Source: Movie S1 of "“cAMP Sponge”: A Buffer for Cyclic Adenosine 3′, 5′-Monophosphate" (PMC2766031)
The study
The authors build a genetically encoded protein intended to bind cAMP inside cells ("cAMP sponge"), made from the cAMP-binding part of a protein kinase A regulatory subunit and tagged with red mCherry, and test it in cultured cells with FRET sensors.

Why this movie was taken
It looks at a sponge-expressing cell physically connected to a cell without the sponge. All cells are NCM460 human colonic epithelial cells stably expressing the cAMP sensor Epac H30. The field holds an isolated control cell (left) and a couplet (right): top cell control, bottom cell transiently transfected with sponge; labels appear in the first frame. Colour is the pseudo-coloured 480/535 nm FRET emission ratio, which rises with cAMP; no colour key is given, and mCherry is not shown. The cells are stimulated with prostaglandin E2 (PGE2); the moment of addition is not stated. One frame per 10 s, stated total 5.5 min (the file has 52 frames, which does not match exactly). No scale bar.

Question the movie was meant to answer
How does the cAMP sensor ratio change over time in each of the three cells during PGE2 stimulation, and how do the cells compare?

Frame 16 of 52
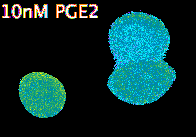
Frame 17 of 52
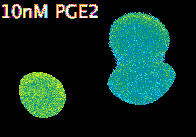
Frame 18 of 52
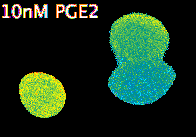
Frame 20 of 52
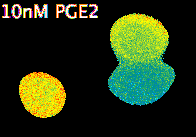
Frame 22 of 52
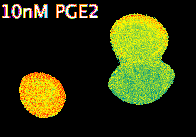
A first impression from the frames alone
Lag followed by a steep, nearly full-sized cAMP rise in the sponge cell. Frames: both controls rise from frames 16-18. The sponge cell stays near baseline, creeps up slightly across its body at frames 19-20, then climbs at frames 21-24 about as steeply as the controls did, and peaks around frames 27-29. By eye its rise from baseline matches its partner's. Known: a finite high-affinity buffer removes early cAMP from the sensor, then loses effect once its sites fill. Inference: the sponge turns a graded onset into a delayed, threshold-like one instead of lowering the plateau. A buffer described as reducing cAMP signals could therefore act mainly as a timer for stimuli long enough to fill it. Late PGE2 signalling in this one cell would look similar.

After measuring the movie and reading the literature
CAMP sponge delays a coupled cell's full response
In one cell carrying a cAMP-binding protein and attached to a normal neighbour, the response to PGE2 came about 40 seconds late but then rose as steeply and about as far as its neighbour's, which the source paper already plots and explains.

The tests that would settle the reader's claim (lag against sponge level, PGE2 dose, pulse length) cannot be run on this movie, and part of the paper's evidence goes against the claim as worded.

PGE2 makes these colon cells produce cAMP. One cell carrying extra cAMP-binding protein is joined to an ordinary cell; another ordinary cell lies alone. There is one sponge cell, two controls and one movie.

The observation holds. Decoding colours into palette position gives a trace per cell. The controls reach half their rise at frames 17.9 and 18.4, the sponge cell at 22.2: 38-42 s later. It creeps up until frame 20, then rises by up to 19.0 levels per frame, against 18.8 and 18.9 in the controls, and by 77 levels in all against 74 for its partner and 87 for the lone control. Twelve regions give the same timing. The same fit finds only 0.1 frame between the two controls' rises. A shifted control fits the rise far better than a smoothed one, and a finite-buffer model fits better than one without. None fits rise and fall together well, and the two controls fall at very different times.

The likeliest cause is that the binding protein takes up the first cAMP and fills, after which free cAMP rises. Filling, and supply from the neighbour, are not visible here. The paper supports both: non-binding sponge causes no delay, isolated sponge cells rise late under forskolin, and blocking gap junctions lengthens the delay.

The wider idea, a timer instead of a reducer, is too broad. Fifteen of nineteen isolated sponge cells did not respond to PGE2 and four responded weakly and late. With junctions blocked the plotted sponge response is small. The lag nearly vanishes for the later VIP stimulus. A late but full rise is therefore established for coupled cells given PGE2, not for the sponge in general.

It is not new. The movie legend reports the delay, Fig. 5A plots the same foot, break and equal peak, the text gives about 50 s for eleven sponge cells, and the Discussion says the buffer was overwhelmed. What remains is an untested prediction that short pulses vanish while long ones are delayed. Two other papers opened in part and six searches gave nothing closer than the source paper.

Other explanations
1. Chance late responder, about 8%. For: one cell; authors mention heterogeneous cells when junctions are blocked. Against: 11 sponge cells in the paper, no delay with mutant.
2. Filling by the cell's own cAMP alone, about 10%. For: forskolin fills isolated cells. Against: 0 of 19 isolated cells are described as giving a full PGE2 response. The within-cell timing gradient (half-rise 21.96 near the neck, 22.55 far) cannot decide, as optical overlap would give it.
3. Slow sensor or slow cAMP exchange, 1%. Against: low-pass fit three times worse; normal response to 8-CPT-2'-O-Me-cAMP.
4. Display artefact or late perfusion, 1%. Against: no clipping found, no exact repeats; the touching partner rose four frames earlier.

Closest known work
PMC2766031 (opened, the source) is the nearest: same delay, same full-sized peak, same saturation account. Left as new: only the untested prediction of a duration filter.
PMC7198493 (opened, passages): olfactory marker protein as a natural cAMP buffer in other cells; passages read show no lag-then-full-rise curve.
PMC4526808 (opened, passages): review of cAMP tools; passages returned say nothing on sponge kinetics.
PMC3871652 and PMC8436057 (not opened; abstracts): thresholds by titration for microRNA; PKA subunits buffering cAMP movement in heart cells.

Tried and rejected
Low-pass model: rejected. Pure shift or titration for the whole episode: poor fit. Timing gradient as proof of entry through the neck: rejected, since the near end also falls first (near-far about +4 levels at f20-21, -3 to -5 at f30-34), as blur would give. Partner sag from f24 as drain into the sponge cell: one couplet, cannot tell. Fixed lag: contradicted by the VIP response in Fig. 5A. Searches 13, 14, 15, 18, 19, 20 found no other measurement of sponge delay.

